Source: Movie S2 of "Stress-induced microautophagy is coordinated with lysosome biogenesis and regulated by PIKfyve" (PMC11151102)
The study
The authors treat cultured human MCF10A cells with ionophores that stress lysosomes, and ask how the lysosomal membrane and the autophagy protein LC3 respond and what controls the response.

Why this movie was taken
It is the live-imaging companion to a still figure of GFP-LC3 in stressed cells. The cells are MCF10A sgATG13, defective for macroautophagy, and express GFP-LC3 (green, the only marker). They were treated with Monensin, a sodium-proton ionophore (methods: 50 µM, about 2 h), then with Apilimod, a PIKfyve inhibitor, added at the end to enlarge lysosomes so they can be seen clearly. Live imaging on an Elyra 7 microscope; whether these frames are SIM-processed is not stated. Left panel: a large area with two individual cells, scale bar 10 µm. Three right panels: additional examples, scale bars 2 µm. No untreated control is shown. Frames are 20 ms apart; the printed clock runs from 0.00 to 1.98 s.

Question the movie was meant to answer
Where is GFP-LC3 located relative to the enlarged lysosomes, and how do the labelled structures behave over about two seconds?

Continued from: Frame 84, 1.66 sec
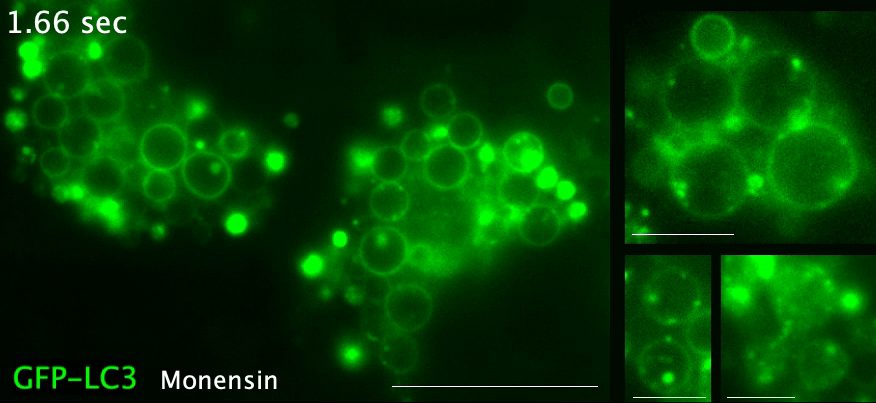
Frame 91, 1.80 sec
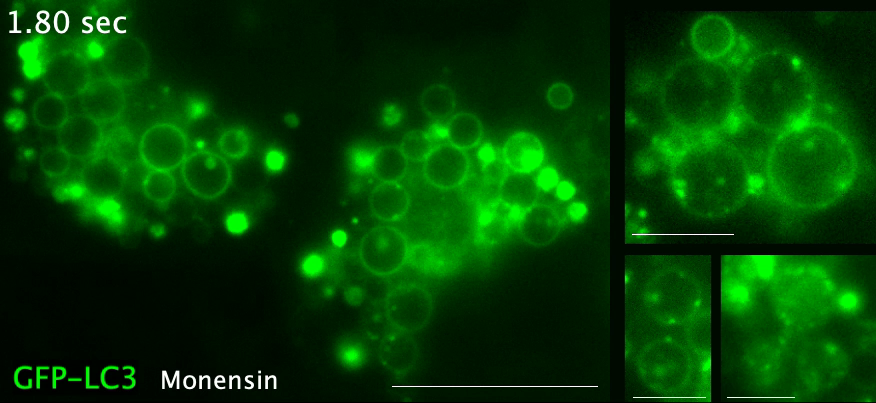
LC3-bearing bodies keep moving in and out of focus within stationary vacuoles, and the lower-left vacuole of the upper panel may show tumbling again. Its lumen looks almost empty until 1.70 s. At 1.72 s a blurred, irregular body is in view to one side of the centre. It is compact at 1.74 s, stands upright at 1.76 s, blurs to a round spot at 1.78 s, and is compact again by 1.80 s, all within about 0.2 µm. Such changes with so little displacement would fit an irregular or paired vesicle rotating, but two small bodies overlapping could look the same. The spots on its left rim stay fixed.

In the largest vacuole, a faint body appears just inside the upper rim by 1.80 s. It may be the one lost at 1.56 s or another. In the small dim vacuole beside the lower-left one, a blurred bright body comes back into view from about 1.74 s, probably the one that had left focus there.

The bright body in the lower stacked vacuole dims from 1.74 s to a haze by 1.80 s, probably leaving focus, while its rim and the spots above remain. In the left cell, the inner body wanders only about 0.35 µm and its vacuole's membrane keeps its shape. The LC3-marked limiting membranes show no budding or rupture, so these bodies still appear to predate the recording.

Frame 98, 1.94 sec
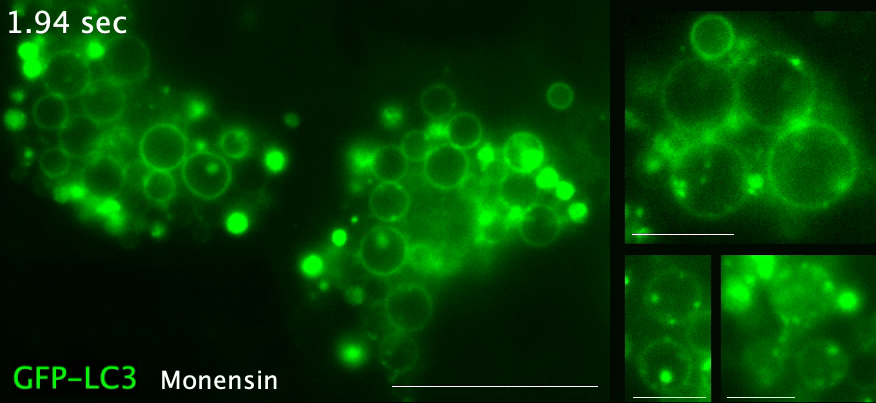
LC3-bearing bodies keep diffusing through depth in stationary vacuoles. In the lower stacked vacuole, a haze sharpens by 1.84 s into a bright body that barely moves until 1.88 s, then drifts about 0.25 µm by 1.94 s while staying in focus. A fainter spot lies near it at first, so this lumen probably holds at least two bodies.

In the lower-left vacuole, the central body vanishes at 1.82 s, returns at 1.84 s, looks two-lobed at 1.88 s and compact at 1.90 s. At 1.92 s two spots lie roughly 0.45 µm apart. Some elongated shapes there could therefore be unlinked bodies passing each other, so my tumbling reading is less secure for this vacuole than for the largest one. Its left-rim spots hold position.

In the small dim vacuole beside it, the bright body is compact against one side of the faint outline at 1.84–1.88 s, then dims. The faint body under the largest vacuole's upper rim is lost by 1.92 s. LC3 thus marks both stable limiting membranes and, most likely, mobile luminal vesicles. Their origin by microautophagy is plausible, but no budding was seen, and with PIKfyve inhibited little would be expected now.

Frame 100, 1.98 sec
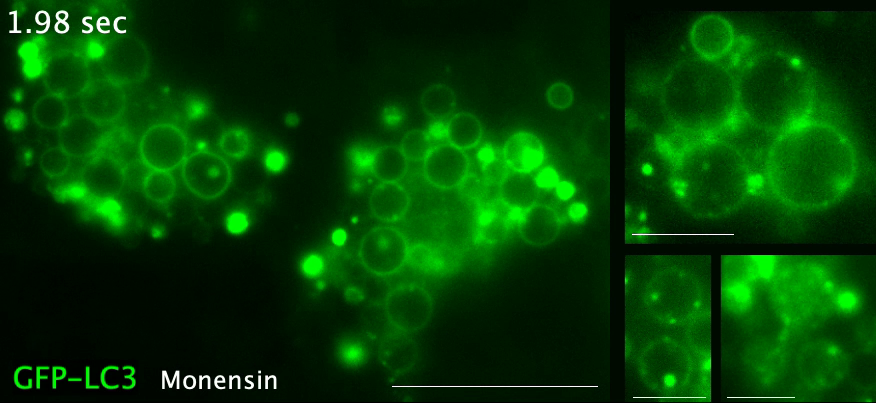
LC3-bearing bodies are still moving independently through depth as the recording ends. In the lower-left vacuole, two faint bodies lie about 0.3 µm apart at 1.94 s. The lower fades by 1.98 s while the upper barely moves, which supports two unlinked bodies there rather than one tumbling pair. The left-rim cluster stays fixed.

In the small dim vacuole beside it, a blurred body sharpens into a bright, compact spot while shifting only about 0.15 µm. It is probably the body that has moved in and out of focus there throughout, and it has stayed within that vacuole's faint LC3 outline. In the lower stacked vacuole, the bright body drifts less than 0.2 µm; the three spots above persist.

Over two seconds, the cells keep LC3 on stable limiting membranes, consistent with single-membrane conjugation, and on mobile, probably luminal bodies. No budding was seen, so microautophagy remains an inference about events before filming, and this marker alone cannot show that the bodies are vesicles.

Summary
Monensin should neutralise and osmotically stress lysosomes. In other work, the V-ATPase then recruits ATG16L1, which lipidates LC3 directly onto the single limiting membrane, without the ATG13-dependent step missing here [PMC9082624]. Apilimod swelled the compartments so membrane and lumen could be told apart.

The response was established before filming: at 0.00 s GFP-LC3 already outlined many round vacuoles, and these membranes stayed intact and in place, within about 0.05 µm, in the vacuoles that could be fitted well. Within many outlines, smaller LC3-bearing bodies wandered without direction and passed through focus, most likely diffusing in the lumen. In the largest vacuole of the upper small panel, a body sharpened around 0.18 s, left focus by 0.38 s, reappeared by 0.48 s and was lost around 0.8 s. A body, probably the same one, returned near 1.28 s, changed orientation to 1.50 s and was gone by 1.56 s. Other spots kept to rims. On the lower-left vacuole a left-rim cluster came into focus between about 0.36 and 0.68 s and then stayed. Beside the lower stacked vacuole, one spot slid along the rim. No budding, fusion or rupture was visible.

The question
The movie answers this partly. GFP-LC3 clearly lies on the limiting membranes of enlarged vacuoles (all frames, including 0.00 and 1.98 s) and very probably on bodies inside them. The best luminal evidence is bodies sharp in the same plane as the rim and away from it: the largest vacuole at 0.48 and 1.50 s, and the lower stacked vacuole at 1.04 and 1.94 s. Two further bodies never cross their vacuole's outline in two seconds: the one in the left cell, visible throughout, and one in a dim vacuole about 0.7 µm across beside the lower-left vacuole. In the study's companion movie of monensin- and apilimod-treated cells, similar vacuoles carry LAMP1 and TRPML1 on the rim and on moving inner bodies, which supports lysosomal identity. Over two seconds, membranes stay put while inner bodies diffuse, and some spots remain confined. This movie alone doesn't prove vacuole identity, enclosure in three dimensions, vesicle structure or monensin dependence. It also doesn't show how the bodies formed; microautophagy is plausible but unseen. Absence of budding is weak evidence against it, because the authors' commentary reports that PIKfyve, inhibited here, is needed for these vesicles to form [PMC11864672].

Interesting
1. Rim spots behave in at least three ways. Some are fixed to within a few hundredths of a micrometre, as on the upper-right vacuole of the upper panel. Small ones on the lower-left vacuole stay on the rim but wander along it. One just outside the lower stacked vacuole slid about 0.5 µm in one direction at nearly 2 µm/s from 0.34 to 0.64 s, then slowed. The first two could be membrane domains, stalled invaginations or organelle contacts; the last fits a motor-driven vesicle. I am confident of the behaviours, not their cause. Imaging with a lysosomal membrane marker, a microtubule label and nocodazole, then correlative electron microscopy, would test this.

2. Inner bodies differ in speed within one lumen, and some change outline while barely moving. The largest vacuole's body diffuses at only about 0.1–0.2 µm²/s, and its elongation exceeds what blurring at that rate should produce. Bodies may be vesicles of different sizes, some linked or irregular. Confidence is moderate for size and for tumbling in the largest vacuole, lower elsewhere because separate bodies can overlap. Faster three-dimensional tracking and electron microscopy would help.

3. Inner bodies stay fluorescent. Some vacuoles show none, while one in the lower-right panel holds several jostling together. Monensin may spare luminal GFP by neutralising pH, and vacuoles may differ in uptake. Both are tentative, since empty lumens may hide out-of-focus bodies. Monensin washout with a ratiometric pH sensor and acid-stable LC3 tag, plus full-volume counts, would test them.

